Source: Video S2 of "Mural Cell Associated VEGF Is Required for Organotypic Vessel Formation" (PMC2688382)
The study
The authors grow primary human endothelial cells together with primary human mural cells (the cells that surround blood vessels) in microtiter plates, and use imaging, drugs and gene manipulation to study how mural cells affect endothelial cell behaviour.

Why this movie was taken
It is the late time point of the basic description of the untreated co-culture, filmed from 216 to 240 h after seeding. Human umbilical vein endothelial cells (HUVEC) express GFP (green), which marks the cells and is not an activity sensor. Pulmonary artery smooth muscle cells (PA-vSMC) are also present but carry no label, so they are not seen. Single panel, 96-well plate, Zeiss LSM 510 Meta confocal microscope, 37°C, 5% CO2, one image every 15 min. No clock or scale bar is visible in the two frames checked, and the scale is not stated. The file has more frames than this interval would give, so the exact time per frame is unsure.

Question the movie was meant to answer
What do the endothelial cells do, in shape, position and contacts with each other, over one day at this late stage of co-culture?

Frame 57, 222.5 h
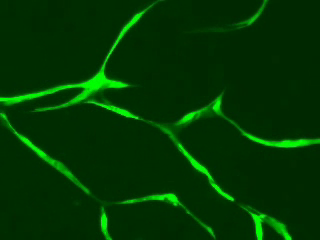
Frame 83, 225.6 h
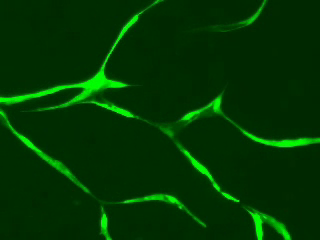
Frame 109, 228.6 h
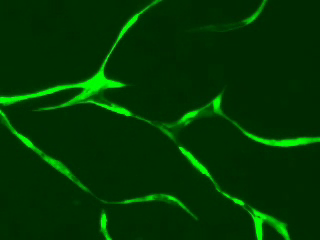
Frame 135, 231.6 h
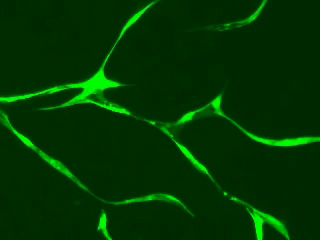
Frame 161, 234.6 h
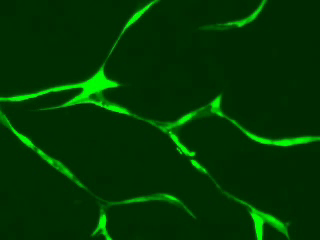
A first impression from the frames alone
Nodes do not recoil when the cord between them breaks or its cells are lost. Seen: the cord opens a gap at about 222.2 h, closes it, then loses both bright bodies. Yet the branch point, triangular node and forked cells stay almost in place apart from small shared drift, and the angles between cords hold. Cords also follow curves, and the bend persists after its tail withdraws. Established: a structure hanging under tension between nodes should recoil when cut, so these losses resemble a natural ablation test. Inference: cords are probably anchored along their length to matrix or unlabelled PA-vSMC, so layout is stored outside the HUVEC. This could explain how the network outlasts its members. Against it: faint membrane may still have carried load, recoil could be smaller than the resolution, and slow failure could dissipate tension.

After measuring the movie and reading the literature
Vessel network nodes stay put when a cord breaks
In one nine-day-old culture of blood-vessel cells grown on smooth muscle cells, a single strand opened a gap for several hours and its end junctions moved by less than about one pixel, but the movie cannot tell whether the junctions were anchored or the strand was simply not pulling.

What the movie cannot do comes first. Showing that cords are anchored needs a fast cut, a label for smooth muscle or matrix, and a recoil control. None is available, so the proposed cause is untested.

What is seen is one event. In 1 of 1 clean gaps, in one cord of one movie, 0 of 3 neighbouring nodes moved by a pixel or more. The gap opens from about frame 56 where the cord meets the forked cells. A dim strand remains at frames 60-75; at 78 and 82 the path is as dark as its surroundings. It closes along the same line by about frames 93-100. Branch-fork distance goes from 131.6 to 132.0 px. Drift-corrected outward shifts are 0.19-0.35 px, against -0.26 to +0.66 px for other landmarks. Added shifts of 0.5-2 px are recovered.

Several measurements limit this. The triangular node and fork each move out by about 0.4-0.5 px as the gap widens, and the fork partly returns, so half a pixel of recoil is not excluded. The gap opens slowly. When the bright bodies are lost later, a dim strand stays, so that is not a second cut. Late node positions wander no more than control landmarks, which drift by up to 1.9 px. The lower bend only partly persists.

Video S1, from days 2-4, first seemed to speak against stability: 3 of 7 breaks had abnormal node separation. A second test showed that the excess came before the break, as cells moved apart; across the break 1 of 7 exceeded controls (p = 0.22). With seven breaks, coarse tracking and migrating cells, this neither repeats nor refutes the finding. It also removes my earlier suggestion of a change with culture age.

Anchoring remains the best guess at about 0.45. The paper shows collagen IV around cords and HUVEC on a confluent smooth muscle layer, and says blocking collagen disrupts the network. A cord under little tension (0.3), or load released slowly or shared (0.2), would look alike.

The source already reports that networks stabilize and cease migration, citing this movie; none of its six figures plots node position or recoil. The nearest opened paper describes empty collagen IV sleeves after endothelial retraction in retina; Matrigel networks, in contrast, break and retract. What is left is a single measured example, useful mainly as a reason for a laser-cut test with labelled smooth muscle and matrix and with myosin inhibition.

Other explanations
1. The cord carried little tension, so nothing could recoil (about 0.3). For: slow tip withdrawal, curved and kinked path. Against: nothing direct. This movie does not separate it from anchoring.

2. Load was released slowly or kept by other cords or an undetected tether (about 0.2). For: a dim strand at frames 60-75, image spacing of 15 min or more, other cords on every node. Against: the gap is at off-path brightness at frames 78 and 82, which excludes a visible strand but not an unlabelled or very thin one.

3. Small real recoil of about half a pixel (about 0.05). For: triangle and fork shifts at frames 63-70 and partial fork return. Against: leftcord moves +0.66 px over the same window, the branch point does not move until about frame 82, and the triangle does not return.

4. Artefact: repeated frames and shared drift of about 2-4 px early are present, but drift is subtracted and 1-2 px steps are recovered.

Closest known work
Nearest: PMC4401640 (opened, passages): in mouse retina, endothelial cells retract into neighbouring segments and leave empty collagen IV sleeves. Same: the path can outlast the cells. Different: in vivo, flow-linked, no node-displacement measurement in the passages read. Left as new: one measured node-stability example in a mural-cell co-culture, without a matrix label.

PMC2688382 (source; passages, all six figures): same culture, stability and sleeve reported; no break or recoil analysis seen.

PMC6834294 (opened, passages): contrast case; on soft Matrigel narrow clusters break and retract and holes merge.

PMC6327038 (opened, passages): matrix under endothelial networks recovers little after cell lysis. Same: layout kept in matrix. Different: no mural cells, no single-cord break.

PMC6732425 (opened, search words had no match; title and abstract opening only): basement-membrane-like structures around endothelial networks.

PMC6863948 (not opened, search result only): abandoned vessels after angiogenesis inhibition.

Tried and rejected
Repeated natural ablation: rejected; only 1 event reaches background, the later loss leaves a strand.

Day 2-4 versus day 9 switch, suggested in my first draft: dropped. In Video S1 the excess separation precedes the breaks, and 6 of 7 breaks show no excess across the break. Detection there is coarse (control 95th percentile 1.5 px), nodes were chosen automatically, tracking is weak in three of seven (correlation 0.64-0.66), and candidate 4 was already open.

Video S1 as a recoil control: rejected, cells are migrating. So no positive control for real recoil exists, only added shifts.

Cord straightening of 3-6 px in star-node coordinates: not confirmed against the node chord.

Searches for cut-and-recoil in such co-cultures gave nothing; weak evidence of absence.

